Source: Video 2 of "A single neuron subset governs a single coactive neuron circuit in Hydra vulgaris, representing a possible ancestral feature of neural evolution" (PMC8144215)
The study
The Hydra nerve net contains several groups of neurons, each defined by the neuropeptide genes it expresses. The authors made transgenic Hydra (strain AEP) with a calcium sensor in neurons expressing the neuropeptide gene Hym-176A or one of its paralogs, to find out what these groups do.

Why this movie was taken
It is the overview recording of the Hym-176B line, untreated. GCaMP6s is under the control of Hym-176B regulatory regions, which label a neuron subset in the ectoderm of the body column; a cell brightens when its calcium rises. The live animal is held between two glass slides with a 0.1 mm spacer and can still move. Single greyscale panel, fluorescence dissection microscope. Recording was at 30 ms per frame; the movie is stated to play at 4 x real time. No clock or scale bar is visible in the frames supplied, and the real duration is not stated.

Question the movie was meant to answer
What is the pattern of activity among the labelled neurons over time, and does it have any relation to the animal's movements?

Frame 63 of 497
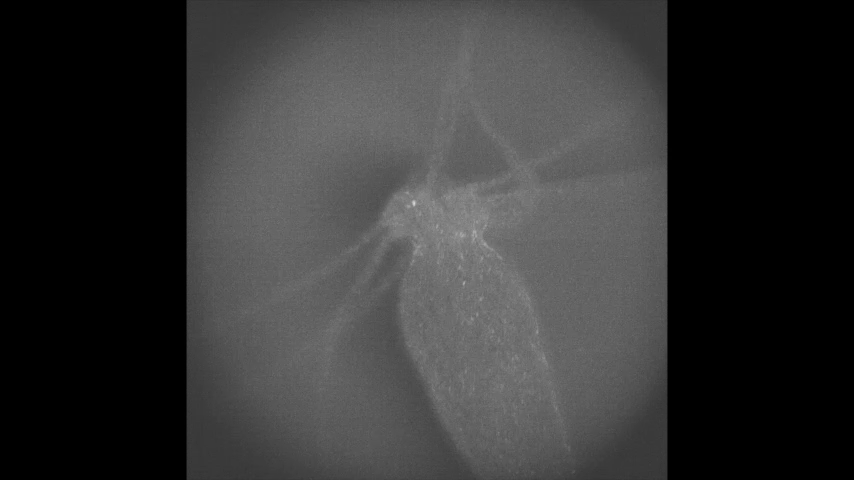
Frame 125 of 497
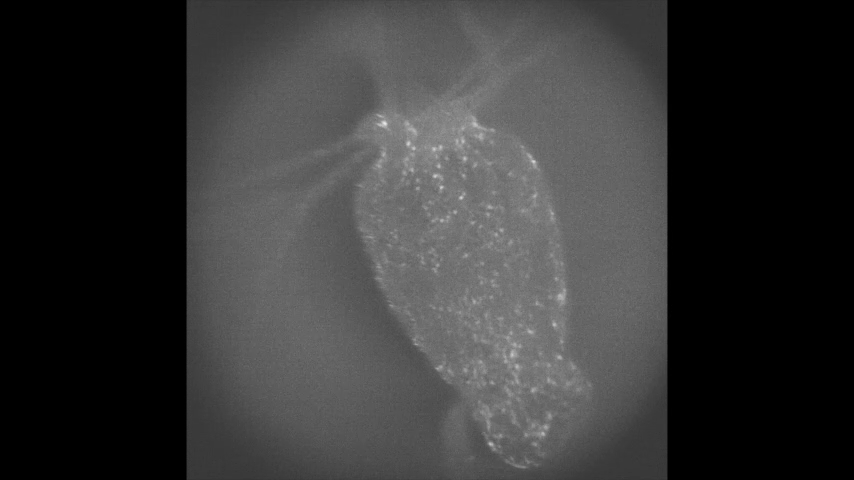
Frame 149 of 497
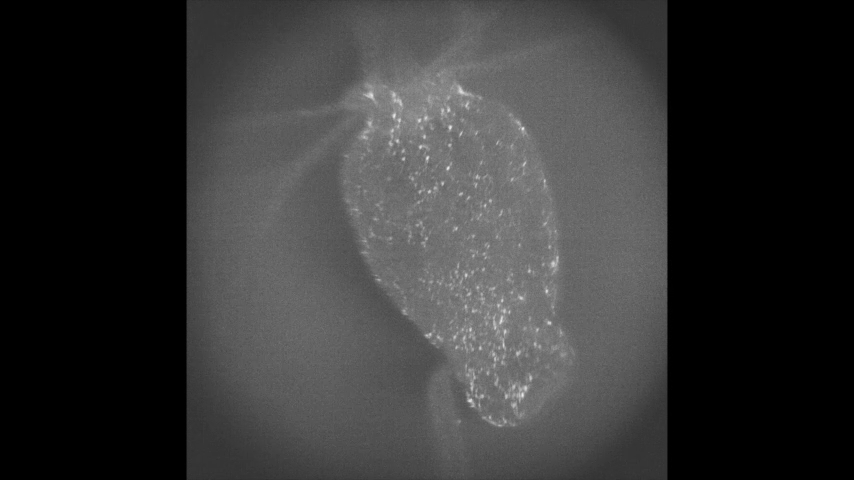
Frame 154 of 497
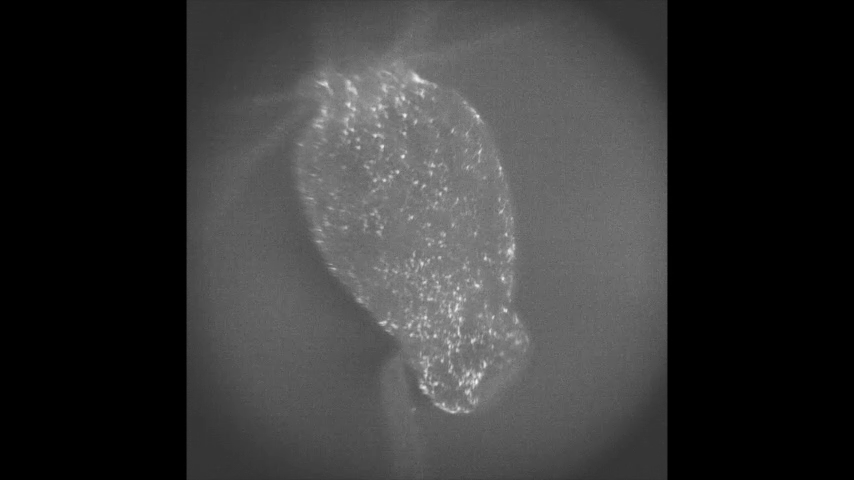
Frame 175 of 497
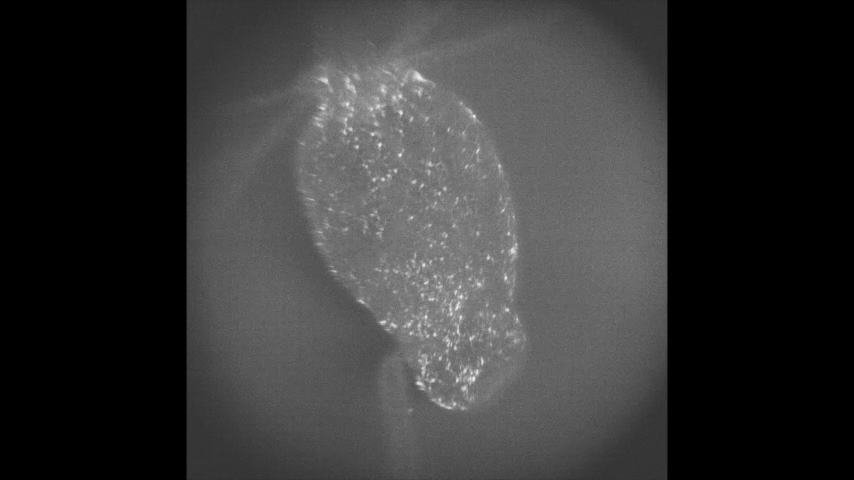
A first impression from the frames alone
Pulse interval first shortens, then lengthens, with the turning point close to maximum contraction. From the pulse times in the notes, gaps run 23, 22, 22, 20, 19, 24, 30, 28, 32, 40, 39, 49, 57 frames. The early acceleration was not discussed before. The shortest gap (131 to 150) falls just before the column is shortest (about frame 165), and gaps then grow as the polyp re-extends. A pacemaker that simply runs down would not predict the acceleration or the match to body length. Inference: stretch or internal pressure may feed back on the pacemaker, or an intrinsic accelerate-then-adapt rhythm may happen to run alongside the movement. The recentring shifts at 95-154 overlap the shortest gaps, so mechanical disturbance is a rival explanation.

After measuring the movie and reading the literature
Hydra body nerve pulses quicken, then slow
In one recorded contraction episode, a Hydra's body neurons fired together slightly faster at first and then ever more slowly as the animal lengthened again, a pattern the source paper already prints for related neurons, and whether body mechanics causes it is untested.

No available recording tests the proposed cause, and my own length measurements disagree, so the mechanism stays open. The timing does not.

In Hydra a contraction episode comes with a train of pulses in which labelled body neurons brighten together. Fourteen pulses in this movie give gaps of 22, 23, 22, 19, 19, 24, 30, 28, 32, 40, 39, 49 and 57 frames. The last three, at 0.12 s per frame, reproduce the spacing printed in Fig. 1D. The speeding-up is about 15% and overlaps times when the animal was moved in the field. The slowing is threefold.

The shape is not peculiar to this recording. Early gaps shorten in 4 of 4 untreated movies I measured (main, 1, 8, 15), and lengthen later in 3 of 3 followed long enough. Movies 1 and 8 show foot neurons; only the main movie shows both phases in the body subset. The paper prints the full shape in Figs 1F and 1H, and speeding at onset in Figs 3B and 3D.

Does length set the gap? The column is shortest at frame 165, just after the shortest gaps. Afterwards outline length and gap rise together (rho 0.90, p = 0.002, 8 gaps), but both simply increase with time. Strain from tracked neurons gives a weaker link there (0.60, p = 0.12) and none over all 13 gaps (0.12, p = 0.69). The first gap is short although the animal is extended. One simple length rule is therefore unlikely, but feedback remains possible.

Procaine stops contraction while firing continues. Of three preparations, two have near-constant gaps (Movie 12, Figs 3F and 4E; Movie 14) and one is irregular (Fig. 4G). None shows the smooth speeding and slowing. This favours mechanical feedback, but procaine blocks sodium channels, and Movie 14 is only a window of a train. Osmolarity is known to alter contraction-burst frequency, with a pressure sensor suggested (PMC7452734), but I found no account there of gap order within a burst.

I judge an intrinsic warm-up-and-adapt rhythm somewhat more likely (55%) than mechanical feedback (33%); both are inferences. The interval pattern itself is real, ordinary for these bursts, and already printed without comment in the text I read. The older electrical literature could not be opened and may describe it.

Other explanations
1. Mechanical feedback (stretch, tension, pressure), about 33%. For: near-constant gaps in Movie 12 (2.80, 3.20, 2.72, 2.66, 3.08, 3.02 s, from a train whose start is seen, Figs 3F and 4E) and Movie 14 (about 102, 104, 108 frames; only a window of a train); late gap rises with outline length. Against: first gap is short in a long animal; third procaine preparation irregular (Fig. 4G: 6.59, 5.46, 1.01, 0.97, 6.64, 5.08 s); procaine is a sodium-channel blocker; tension and pressure were not measured.
2. Repositioning shortened the early gaps, about 5% as main cause. For: jumps coincide. Against: the shape appears in other recordings (Movies 1, 8; Fig. 1H), though I did not exclude repositioning in each of them.
3. Blue light starts the burst and the response adapts, about 5%. For: light hastens excitation near the head (Fig. 5D,E). Against: procaine animals are also illuminated and do not slow.
4. Length merely follows pulse rate: a simple leaky-integrator fit failed (R2 0.09), so not supported in that form.
5. Encoding artefact: last gaps match Fig. 1D; under 2%.

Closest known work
Nearest: PMC8144215 (opened), which prints the same shape but does not discuss it or relate gap to length. Left as new: only the early gaps of this one movie and the comparison of gap with length.
PMC7452734 (passages read): osmolarity changes contraction-burst pulse number and frequency, and a tissue-pressure sensor is proposed. Same idea of body state affecting the rhythm; differs in giving totals, with no gap order within a burst in what I read.
PMC8324302 (passages read): measures time between contraction pulses after resection and touch-evoked pulses; no within-burst trend in the passages.
PMC11452936 (passages read) and PMC10907378 (opened by word search): no interval trend found.
Passano and McCullough (1963-64) electrical recordings probably describe such intervals; recalled from memory only, not opened.

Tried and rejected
Withdrawn from my first draft: the claim that gaps lengthen while body length is constant. Tracked spots are within 1.5% from frame 264, but relative to frame 165 they vary from 1.06 to 1.10, relative to frame 100 from 1.02 to 1.12, and the outline lengthens from about 389 to 422 px; the published distance between two cells falls over this stretch (Fig. 2D). These measures disagree, so late length is not settled.
Outline length before frame 155 is unusable (tentacles, foot out of frame). Leaky-integrator fit failed (R2 0.09). A first tracking script crashed and was rerun. Automatic detection found only 4 of 7 Movie 12 pulses, so its gaps rest on Fig. 4E; it also found none in Movie 15 until smoothed.

